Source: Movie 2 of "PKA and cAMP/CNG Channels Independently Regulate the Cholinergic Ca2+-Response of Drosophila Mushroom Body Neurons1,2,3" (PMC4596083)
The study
The authors image calcium in the mushroom bodies of living adult female Drosophila, through a window cut in the head capsule. They use genetics and drugs to test what parts of the cAMP signalling pathway do to the calcium response to nicotine, which activates nicotinic acetylcholine receptors.

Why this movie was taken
It compares two flies given nicotine in the bath (25 µM; 1 min in the standard protocol). Left, 'Control': a Canton-S control. Right, 'mC*': a fly expressing UAS-mC*, a constitutively active catalytic subunit of mouse protein kinase A (PKA), in the mushroom body neurons (Kenyon cells). Both carry GFP-aequorin in these neurons, which emits light when it binds calcium. Dots are detected photons, in pseudocolour (2-6 photons per pixel); there is no anatomical image and no structure is labelled. Each frame sums 1 s of light and is shifted by 250 ms. The printed clock runs from -10 to 91 s; the caption does not define its zero. 20x objective; no scale bar.

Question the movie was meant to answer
How does the light signal over space and time after nicotine compare between the control and the mC* fly?

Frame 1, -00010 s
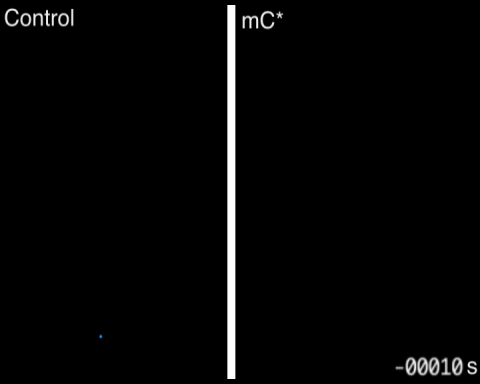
Kenyon cells, about 2,000 per hemisphere in the adult fly, are the intrinsic neurons of the mushroom body, a centre for olfactory memory. Their dendrites in the calyx receive acetylcholine from olfactory projection neurons, and their axons run through the peduncle into the lobes. Nicotine bypasses that presynaptic release by opening nicotinic receptors directly. Cations enter, the cells depolarise, and calcium probably rises both through the receptors and through voltage-gated calcium channels, until pumps, exchangers and receptor desensitisation bring it down. PKA normally becomes active when cAMP frees its catalytic subunits from the regulatory subunits; mC* escapes that control, so the experiment asks how persistent PKA activity reshapes the calcium response. PKA could act on receptors, channels or calcium clearance, or alter the neurons over a longer period.

Both mushroom bodies now appear quiet. GFP-aequorin yields one isolated spot in the control and none in the mC* fly, as expected if resting calcium is low and Kenyon cells fire sparsely. A single spot could be detector background, so it is no evidence of a difference between the flies. Because aequorin emission climbs steeply with calcium and pixels with fewer than two photons are not displayed, this darkness cannot show whether mC* alters resting calcium.

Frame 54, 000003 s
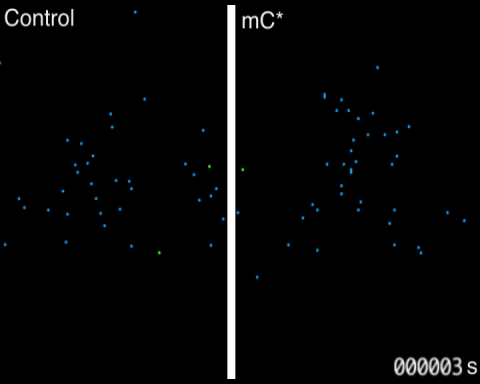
Kenyon cells in both flies are now beginning a calcium rise, most simply the first response to nicotine reaching their receptors. GFP-aequorin gave only a few scattered spots per second until about 1 s on the clock, then rises to nearly 40 in each fly by 3 s. In mC* these spots lie closer together than chance would place them, as expected if many neurons of a mushroom body are recruited together because the bath drug reaches them without needing odour-driven input. The control's spots are spread more evenly, so their grouping is not yet clear. Which spots belong to calyx, cell bodies or lobes cannot yet be said.

At this stage control and mC* emit similar amounts, nearly all at the lowest displayed photon counts, so persistent PKA activity has not prevented the response from starting. The matched onset does not prove equal latency, since the two recordings may have been aligned. The abruptness is probably exaggerated by aequorin's steep calcium dependence and the two-photon display threshold.

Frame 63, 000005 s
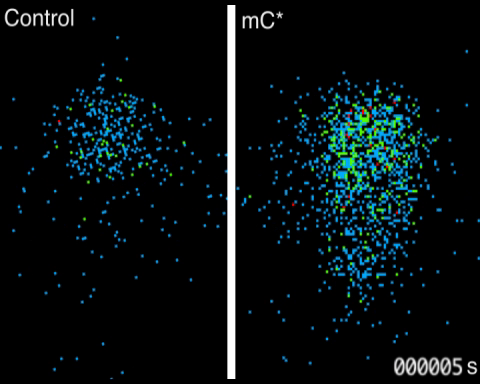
Kenyon cells in the mC* fly now raise calcium faster and over a larger area than those in the control. In both flies GFP-aequorin light first condenses into one compact domain by about 4 s, probably calyx and cell bodies. The mC* signal then pulls ahead and, by 5 s, fills a second zone adjoining the first, perhaps peduncle or lobes, with many pixels at higher photon counts. The control domain also strengthens but stays compact, with sparse light beyond it.

Spikes cross these axons in milliseconds, so the roughly one-second lag more likely reflects nicotine access or slower calcium build-up to visible levels. Persistent PKA activity may increase current through nicotinic receptors or calcium channels, or slow clearance, but aequorin's steepness inflates modest differences, and sensor amount could differ between these two flies.

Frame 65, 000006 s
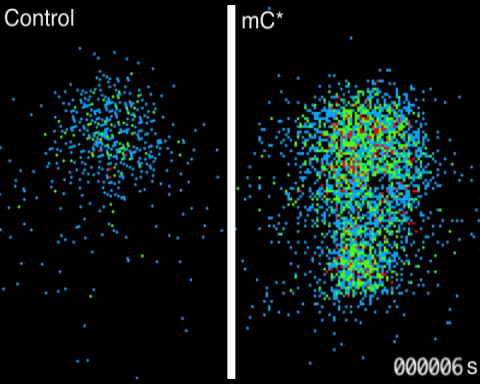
Kenyon cells in the mC* fly are still accelerating their calcium rise, and it now has two centres. The first domain reaches higher photon counts throughout, while the second, only sparsely lit at 5 s, becomes a focus of its own, brighter than the stretch joining it to the first. Scattered light or calcium diffusing out of the first domain should fade with distance, and diffusion would be far too slow. Calcium is therefore probably entering locally, through nicotinic receptors on the axons, through voltage-gated channels opened as they depolarise, or both. Sodium spikes may not be needed, because in earlier aequorin recordings tetrodotoxin left the first nicotine response of these neurons intact (PMC1803028). This makes the lobes a more likely source than the peduncle, though the anatomy remains unlabelled.

Control cells rise only modestly, mostly in their original domain, with no second focus. Since they are still climbing, their response may be slower as well as weaker. Persistent PKA activity could favour axonal excitation or calcium entry, but a steep sensor might hide a smaller control signal there.

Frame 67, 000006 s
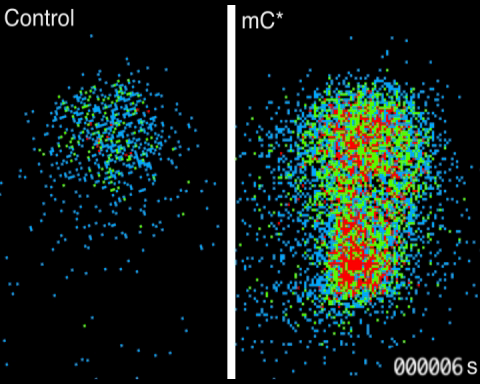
Kenyon cells in the mC* fly now raise calcium fastest in the second domain, the probable lobes, which started later but overtakes the first within about half a second. GFP-aequorin reaches the top displayed counts across its core, and the stretch toward the first domain fills in strongly. A fixed difference in sensor amount could explain which domain ends up brighter, but not by itself the delayed start, so the two compartments probably follow different calcium time courses. Axons may cross a threshold at which depolarisation and voltage-gated calcium channels reinforce each other, even without sodium spikes, and persistent PKA activity could make that easier to reach. Because each frame sums 1 s, the true rise is probably steeper than it looks, and the capped display may hide how high the core goes.

Control cells brighten slightly within the original domain, with only sparse light beyond it. Nicotine is thus activating these neurons without visibly recruiting a comparable second focus so far.

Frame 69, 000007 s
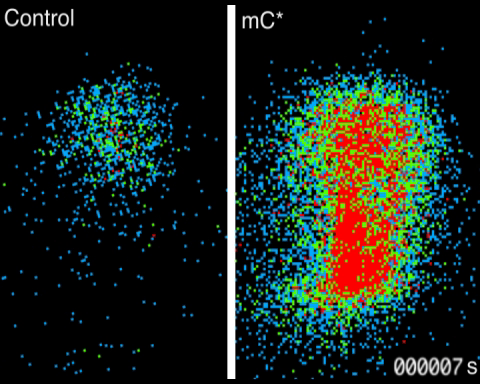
Kenyon cells in the mC* fly are still gaining calcium in every responding region, so entry continues to outpace clearance and receptor desensitisation. Each aequorin molecule gives its light only once, so growing emission also means the sensor is not yet limiting. The probable lobes now sit at the top displayed count almost throughout, and a bright column links them to the first domain, perhaps through axons of the peduncle. This column fills in from the lobe side, but that need not be calcium travelling backward, since brighter regions simply reach the display cap first. A flank on one side of the lobe domain also strengthens. Its asymmetry hints at another axonal branch, although scattered light probably widens the overall outline.

Control cells gain slightly within their original domain, while light beyond it stays sparse. The gap between the flies is therefore widening, with persistent PKA activity probably amplifying axonal excitation or calcium entry.

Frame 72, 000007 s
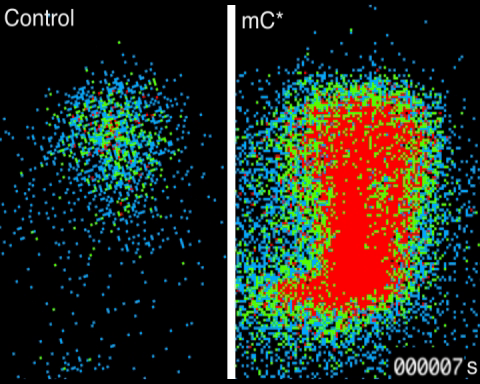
Kenyon cells in the mC* fly are still gaining calcium, and the response now appears to follow their axon branches. The weak flank beside the probable lobes becomes a distinct side arm, with top displayed counts advancing outward from its base. Scattered light should spread more evenly, so this strongly directional arm favours a real axonal branch. In adult flies, α/β and α′/β′ axons fork into vertical and medial lobes while γ axons run medially, so the arm is probably a medial lobe. Its delay need not mean a travelling wave, since a dimmer or thinner branch reaches the display cap later. The first domain and the column also fill in, so entry still outpaces clearance throughout.

Control cells brighten too, their domain extending slightly toward where the mC* column would lie, perhaps into the proximal axons. A sparse cluster, about 30 spots, also gathers well beyond this extension, at the edge of view and separated from it by a darker stretch. It may be a distant part of the lobes starting to respond, or other neurons carrying the sensor. No strong second focus has formed, so the control response is weaker or slower but has not stalled.

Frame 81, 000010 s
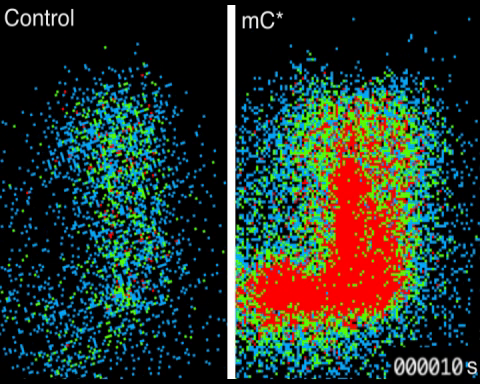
Control Kenyon cells now recruit their axons too: calcium activity extends from the original domain along a column, probably the peduncle, and by 10 s a small focus appears at its far end, near the probable lobes. Control axons are therefore delayed and weaker rather than unresponsive, as the missing second focus had suggested. This advance over about two seconds is far slower than spike conduction, so it more likely reflects nicotine penetration or successive regions building up to visible calcium levels. The cluster at the edge of view reaches about a hundred spots before the column's focus appears, so recruitment is not a simple sweep outward from the first domain. Whether it is lobe tips at another depth or other neurons cannot be told.

In the mC* fly, the first domain passes its peak at about 8 s and dims, while the probable medial lobe fills to the top displayed counts. Calcium clearance, receptor desensitisation or local aequorin consumption could cause that decline. The control's first domain also thins despite emitting far less light, which makes consumption a less convincing common cause. Persistent PKA activity probably makes axonal recruitment earlier and stronger, without preventing decline in the first domain.

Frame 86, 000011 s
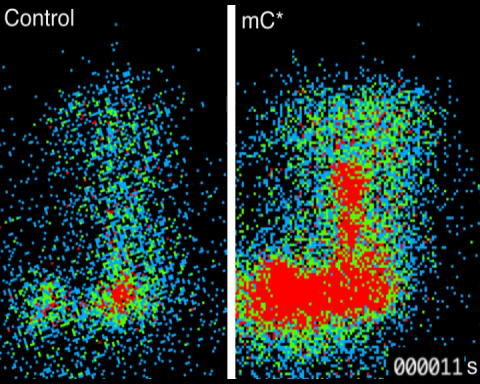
Control Kenyon cells are now strongly recruiting their axonal lobes, repeating the order seen in mC* about four seconds later. The small focus at the column's end climbs to the top displayed counts. A separate focus then gathers from diffuse light where the mC* arm lies, probably in the medial lobe. The sparser stretch between them argues against simple spread of light from the brighter focus, which may be the branch point or a vertical lobe seen end-on. The control's first domain thins meanwhile, so its response is shifting toward the axons rather than growing everywhere.

In mC*, the first domain keeps dimming and the peduncle-like column narrows, but the probable medial lobe stays at the display cap. Axonal calcium may thus outlast that in calyx and cell bodies, through continued local entry or slower clearance, though richer sensor could also keep this lobe bright. Persistent PKA activity appears to advance and amplify a recruitment pattern that control neurons also possess.

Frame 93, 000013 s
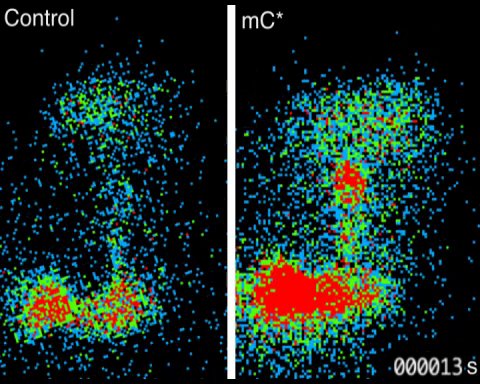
Control Kenyon cells are still raising calcium in the probable medial lobe, where GFP-aequorin gains a dense core by 13 s, while the focus at the column's end broadens and its core loosens. The column narrows to a thin strand, strengthening its identification as peduncle; the wider haze, now fading, was perhaps scattered light or overlying neurons. The first domain divides in behaviour: the part next to the peduncle keeps dimming, while the far side brightens into a compact patch. These are probably different compartments, perhaps cell bodies responding later than the calyx neuropil nearer the axons.

In mC*, decline now reaches the axons. The junction end of the lobes and lower peduncle dim, while the probable medial lobe stays capped and a focus persists near the first domain, perhaps proximal axons with denser channels or simply tighter packing. The column thus empties roughly from the lobe side, where it filled first. Local clearance, desensitisation or aequorin consumption could produce this order. Persistent PKA activity evidently does not prevent termination, and the two flies are converging because the control peaks later.

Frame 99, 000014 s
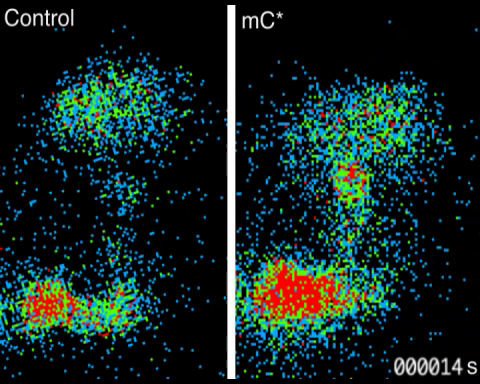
Control Kenyon cells now light a second zone on the far side of the first domain, while activity falls in the proximal axons. GFP-aequorin brightens across nearly the whole width of this outer zone, whose outer fringe shows about three times as many spots as at the first peak, near 8 s, while the part next to the peduncle keeps less than half of its earlier number. The light has moved away from the lobes, so this is mostly late recruitment of another compartment rather than recovery of the same one. Cell bodies are a plausible source, reached late by nicotine or filling slowly with calcium, with the calyx perhaps responding first, but unlabelled light cannot separate them. Since the places differ, sensor consumption in the earlier one is not excluded.

The control's peduncle breaks into faint patches and its junction focus thins, while the probable medial lobe holds its dense core. Proximal axons thus decline before the medial lobe in both flies, suggesting compartment-specific entry or clearance.

In mC*, decline now reaches the probable medial lobe: its capped core shrinks and becomes perforated, and the focus near the first domain weakens. Its first domain dims only slightly, with no comparable outer zone so far. Persistent PKA activity therefore does not hold axonal calcium at its peak, though aequorin consumption may contribute in this brightest region.

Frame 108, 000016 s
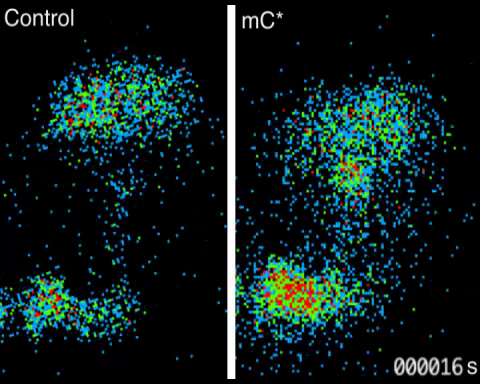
Kenyon cell axons in both flies are now shedding calcium, while light persists around the probable calyx and cell bodies. The control's late outer zone is at its brightest, whereas the mC* first domain fades slowly. The control's medial lobe loses its dense core within about two seconds, its junction focus thins to sparse light and its peduncle almost vanishes. In mC*, the medial lobe falls from a capped mass to a mixed core, and the lower peduncle fades while the proximal focus persists more weakly.

If the standard 1-min nicotine exposure is still under way, axons are recovering despite the drug, perhaps because calcium channels inactivate or receptors desensitise. Cell bodies may instead sustain slower entry or clearance; after odours, prolonged calcium responses are more frequent in Kenyon cell bodies than in their dendrites (PMC5960692). Aequorin consumption is less convincing as the sole cause, since the dimmer control lobe fades too. The control's outer zone outlasts its axons, which weakens my suggestion that axonal calcium generally lasts longest.

The control lobe peaked later yet fades alongside mC*, so its strong phase is shorter. Persistent PKA activity may prolong axonal calcium, although a higher peak also stays above the display cap longer.

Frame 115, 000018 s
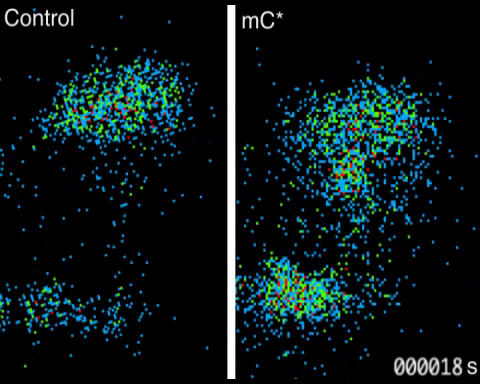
Kenyon cell axons in both flies keep clearing calcium faster than it enters, and the lobes empty much faster than the first domain, probably calyx and cell bodies. GFP-aequorin light thins throughout the control's medial lobe to sparse spots, about a third of its light two seconds before, and its peduncle is nearly dark. The mC* medial lobe loses its capped core but keeps its outline and about two thirds of its light, so calcium is probably falling in place along many axons rather than retreating as a wave. Thin axons have much membrane per volume, which favours rapid extrusion by pumps and exchangers, whereas cell bodies should clear more slowly.

The control's outer zone and the mC* first domain weaken alike, by roughly a fifth to a sixth, so no difference in recovery shows there yet; the mC* proximal focus dims but persists. With its core off the display cap, the mC* lobe at 18 s resembles the control's at about 16 s in density, though it is larger. Persistent PKA activity therefore seems to prolong the axonal response. Higher starting calcium contributes, but the slower fractional fall also hints at slower clearance or lingering entry.

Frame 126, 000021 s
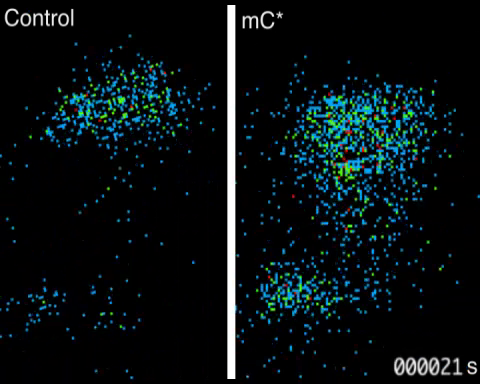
Kenyon cells in both flies have lost most of the axonal calcium signal, and the difference between the flies now appears around the first domain, probably calyx and cell bodies. GFP-aequorin light there was similar in total in the two flies at 18 s. By 21 s the control's has fallen to about half, still outlining its outer zone, while that of mC* dims by only about a sixth. Consumption of aequorin does not easily explain this, because the mC* domain emitted more light earlier yet fades less. Persistent PKA activity may instead sustain calcium entry or slow clearance in this compartment, although nicotine access could also differ, and the control's outer zone need not be the same compartment.

The mC* medial lobe drops from a dense mass to loose spots, as the control's did about three seconds earlier. Starting from a similar brightness, however, its light takes about 2 s to halve, against about 1 s in the control. Axonal clearance is therefore probably slower in mC*, or entry lingers, rather than the lobe simply falling from a higher level. The proximal focus has weakened until it barely stands out from the first domain, so the last strongly active axons are also recovering.

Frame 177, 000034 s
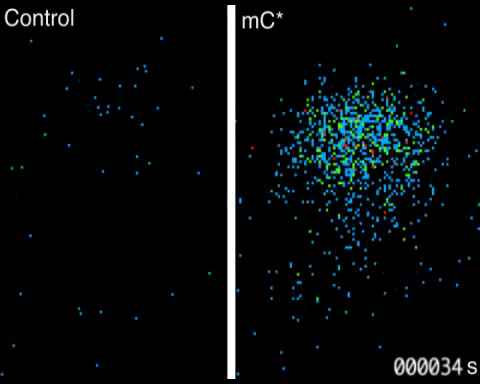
Kenyon cells in the mC* fly now hold calcium high in the first domain, probably calyx and cell bodies, while control cells finish their response. GFP-aequorin light there thins steadily in the control and is nearly down to isolated spots by about 30 s, but stays dense in mC* through 34 s. A difference in sensor amount could scale the light but would not readily turn a decay into a plateau, so calcium entry probably continues to balance clearance. Persistent PKA activity may slow receptor desensitisation, keep calcium channels available or promote release from internal stores, although nicotine access or washout could also differ.

The mC* medial lobe is down to scattered spots by about 27 s, and the proximal focus merges into the first domain. Sustained spiking should keep loading the axons, so the plateau is more likely maintained locally. My earlier statement that PKA does not prevent termination holds so far only for the axons.

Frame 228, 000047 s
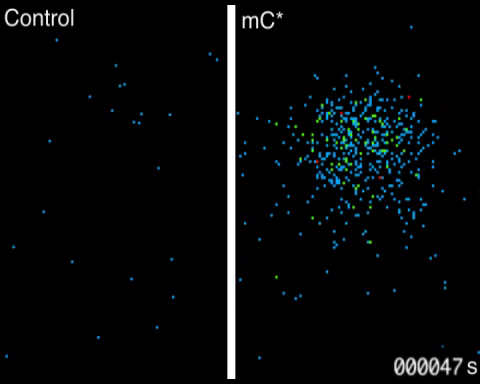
Kenyon cells in the mC* fly are now losing the prolonged calcium rise in the first domain, probably calyx and cell bodies. GFP-aequorin light there leaves its plateau at about 34 s and thins steadily across the whole domain, by roughly two fifths at 47 s. The domain dims in place without moving toward the axons, as expected if clearance gradually overtakes entry in many cells together. If the 1-min nicotine exposure is still under way, receptor desensitisation or channel inactivation is a likelier cause than washout. After some 40 s of emission, aequorin consumption could contribute, and its steep calcium dependence makes a small calcium fall look larger.

The mC* lobes fade to isolated spots, and control cells show only scattered spots, though still several times as many as before nicotine. Persistent PKA activity thus seems to delay recovery in this compartment rather than abolish it.

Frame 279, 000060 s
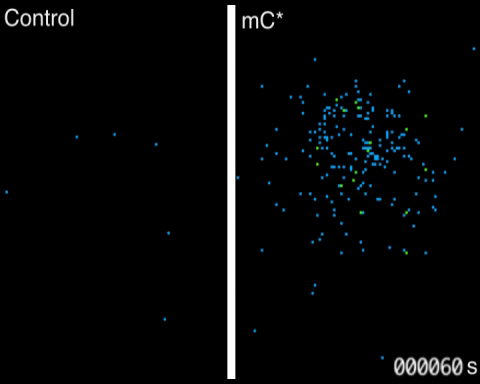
Kenyon cells in the mC* fly keep losing calcium from the first domain, probably calyx and cell bodies, in a gradual decay without any abrupt shut-off. GFP-aequorin spots there fall to well under half between 47 and 60 s, and the dense core dissolves while the domain keeps its place. Many cells are therefore probably recovering together. The axons show no renewed activity. The underlying calcium fall may be modest, because both the steep sensor and the two-photon threshold exaggerate it.

Since the decline began well before a standard 1-min exposure would end, drug removal probably did not start it. The slow tail could reflect persistent PKA activity sustaining entry or store release. Alternatively, mitochondria loaded during the larger initial response may be returning calcium slowly. Aequorin consumption may also contribute.

Control cells show only about a dozen scattered spots, slightly above their quiet level before nicotine, whereas mC* cells remain far above theirs: recovery is much delayed but not yet complete.

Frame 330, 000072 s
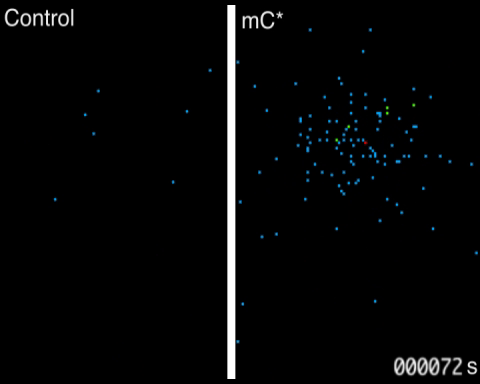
Kenyon cells in the mC* fly are still recovering very slowly in the first domain, probably calyx and cell bodies. GFP-aequorin light there thins steadily to roughly half the spots between 60 and 72 s, without a plateau, leaving its place or reviving the lobes. When light is this sparse, a pixel needs two photons close together in time, so halving the spots may take only about 30% less light and a still smaller fall in calcium. The few brighter pixels change from moment to moment, as photon chance would produce, and do not identify cells firing again.

If the clock's zero is near nicotine arrival, washout of a 1-min exposure could contribute to this late thinning, but no sharp drop marks drug removal. The tail therefore probably reflects slow clearance or lingering entry or store release, prolonged by persistent PKA activity, with aequorin consumption possibly adding. Control cells are close to background, so the difference in recovery persists but is shrinking.

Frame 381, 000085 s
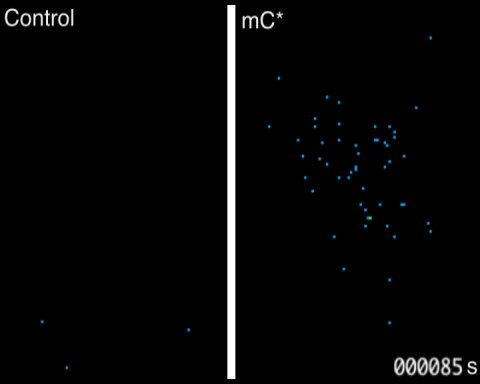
Kenyon cells in the mC* fly continue their slow recovery in the first domain, probably calyx and cell bodies, with calcium still above rest at 85 s. GFP-aequorin spots there fall to fewer than half over these 13 s, thinning across the whole domain with no sudden step, so clearance is probably still only slightly ahead of residual entry or release in many cells together. A few spots gather just beyond the domain, toward the peduncle, at 85 s, but such a brief, sparse group could be chance and does not show axons reactivating.

If the clock's zero is near nicotine arrival, the tail now outlasts a 1-min exposure by some 25 s. It could then reflect nicotine lingering in the tissue, or slow calcium return from mitochondria or other stores, which persistent PKA activity may prolong. Aequorin consumption could make recovery look more complete than it is. Control cells remain at background, so mC* is approaching the control's state but has not reached it.

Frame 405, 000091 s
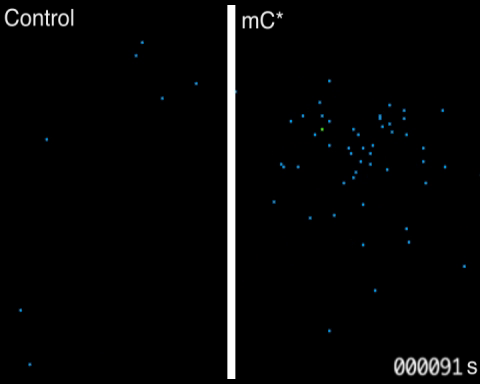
Kenyon cells in the mC* fly hold a low residual calcium signal in the first domain, probably calyx and cell bodies, with no clear further recovery over these last 6 s. GFP-aequorin spots there fluctuate around a few dozen, against none at the start, while control cells show only scattered background. Residual entry or store release may nearly balance clearance, though a very slow decay would look the same in such sparse light. About a dozen spots line up toward the peduncle at 90 s but have dispersed by 91 s, so they could be a brief axonal calcium event or chance.

Up to this point, both flies have activated the first domain and then the axons. The control then lit an outer zone of that domain, while mC* held light where it began. In mC*, axonal recruitment is earlier and larger, the medial lobe clears more slowly, and the first domain recovers far later. Persistent PKA activity probably strengthens calcium entry and prolongs it locally, but one fly of each kind cannot exclude differences in sensor amount, nicotine access or long-term effects of mC* expression.

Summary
Nicotine opens nicotinic receptors on Kenyon cells; the resulting depolarisation probably also opens voltage-gated calcium channels, while extrusion and desensitisation end the rise. Both flies start nearly dark (-10 s) and begin responding by about 3 s. Calcium rises first in one domain, probably calyx and cell bodies, which both respond to nicotine in earlier aequorin work (PMC1803028). In mC*, a second domain, probably the lobes, ignites at 5-6 s, and by 7 s a bright column, probably the peduncle, joins the two. The control recruits its column and lobes about four seconds later, with the probable medial lobe strongest near 13-14 s. Axonal calcium then falls in both flies, largely clearing by about 21 s in the control and 27 s in mC*. The control's first domain dims, but an outer zone farther from the lobes lights up, is brightest near 16 s and fades by about 30 s. In mC* the first domain stays nearly level from about 21 to 34 s, then decays slowly, leaving a weak residue at 91 s and a trace at 109 s, when the recording ends. Persistent PKA activity is thus associated with stronger, earlier axonal recruitment, slower clearance in the medial lobe and much delayed recovery of the first domain.

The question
The mC* fly shows a larger, faster and longer light response than the control, through a broadly similar early sequence. At 7 s, mC* light fills both domains and the column, while control light is mainly in the first. At 14 s, both light the probable medial lobe, more extensively in mC*. At 34 s, only the mC* first domain remains dense, and at 91 s it retains sparse light.

The movie answers clearly for these two flies, but only partly for the genotypes. The control in the study's two companion movies matches this one in outline and timing so closely that it is probably the same fly, so it adds no replicate. Unlabelled anatomy, a display capped at six photons, steep aequorin and possible differences in sensor amount or nicotine access also prevent a quantitative or causal conclusion.

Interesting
1. Recovery depends on compartment. From similar brightness, the mC* medial lobe takes about 2 s to halve its light against about 1 s in the control, and the mC* first domain stays active far longer still. PKA may sustain entry or store release, or slow clearance. One possible route is calcium channel inactivation, which PKA signalling limits in rat thalamic neurons (PMC3229489). The difference is clear here, the mechanism uncertain. Imaging GCaMP with an anatomical marker, during fast nicotine washout and store block, would test it; adult-only mC* expression would separate acute from developmental effects.

2. The control's late light, from about 12 s, lies on the far side of its first domain, where little was lit before, and mC* shows no such second zone. Calyx may respond first and cell bodies later. I am confident of the change of place, not of its source. Imaging dendrites and cell bodies separately would help. Spikes may matter little, since tetrodotoxin spared the first nicotine response in earlier recordings (PMC1803028).

3. In mC*, a focus beside the first domain outlasts the adjoining column (14 s); the control has only a faint patch there. Proximal axons may be rich in calcium channels, or just tightly packed. Confidence is low. Tagged channels and ratiometric imaging, with channel blockers, could distinguish these.

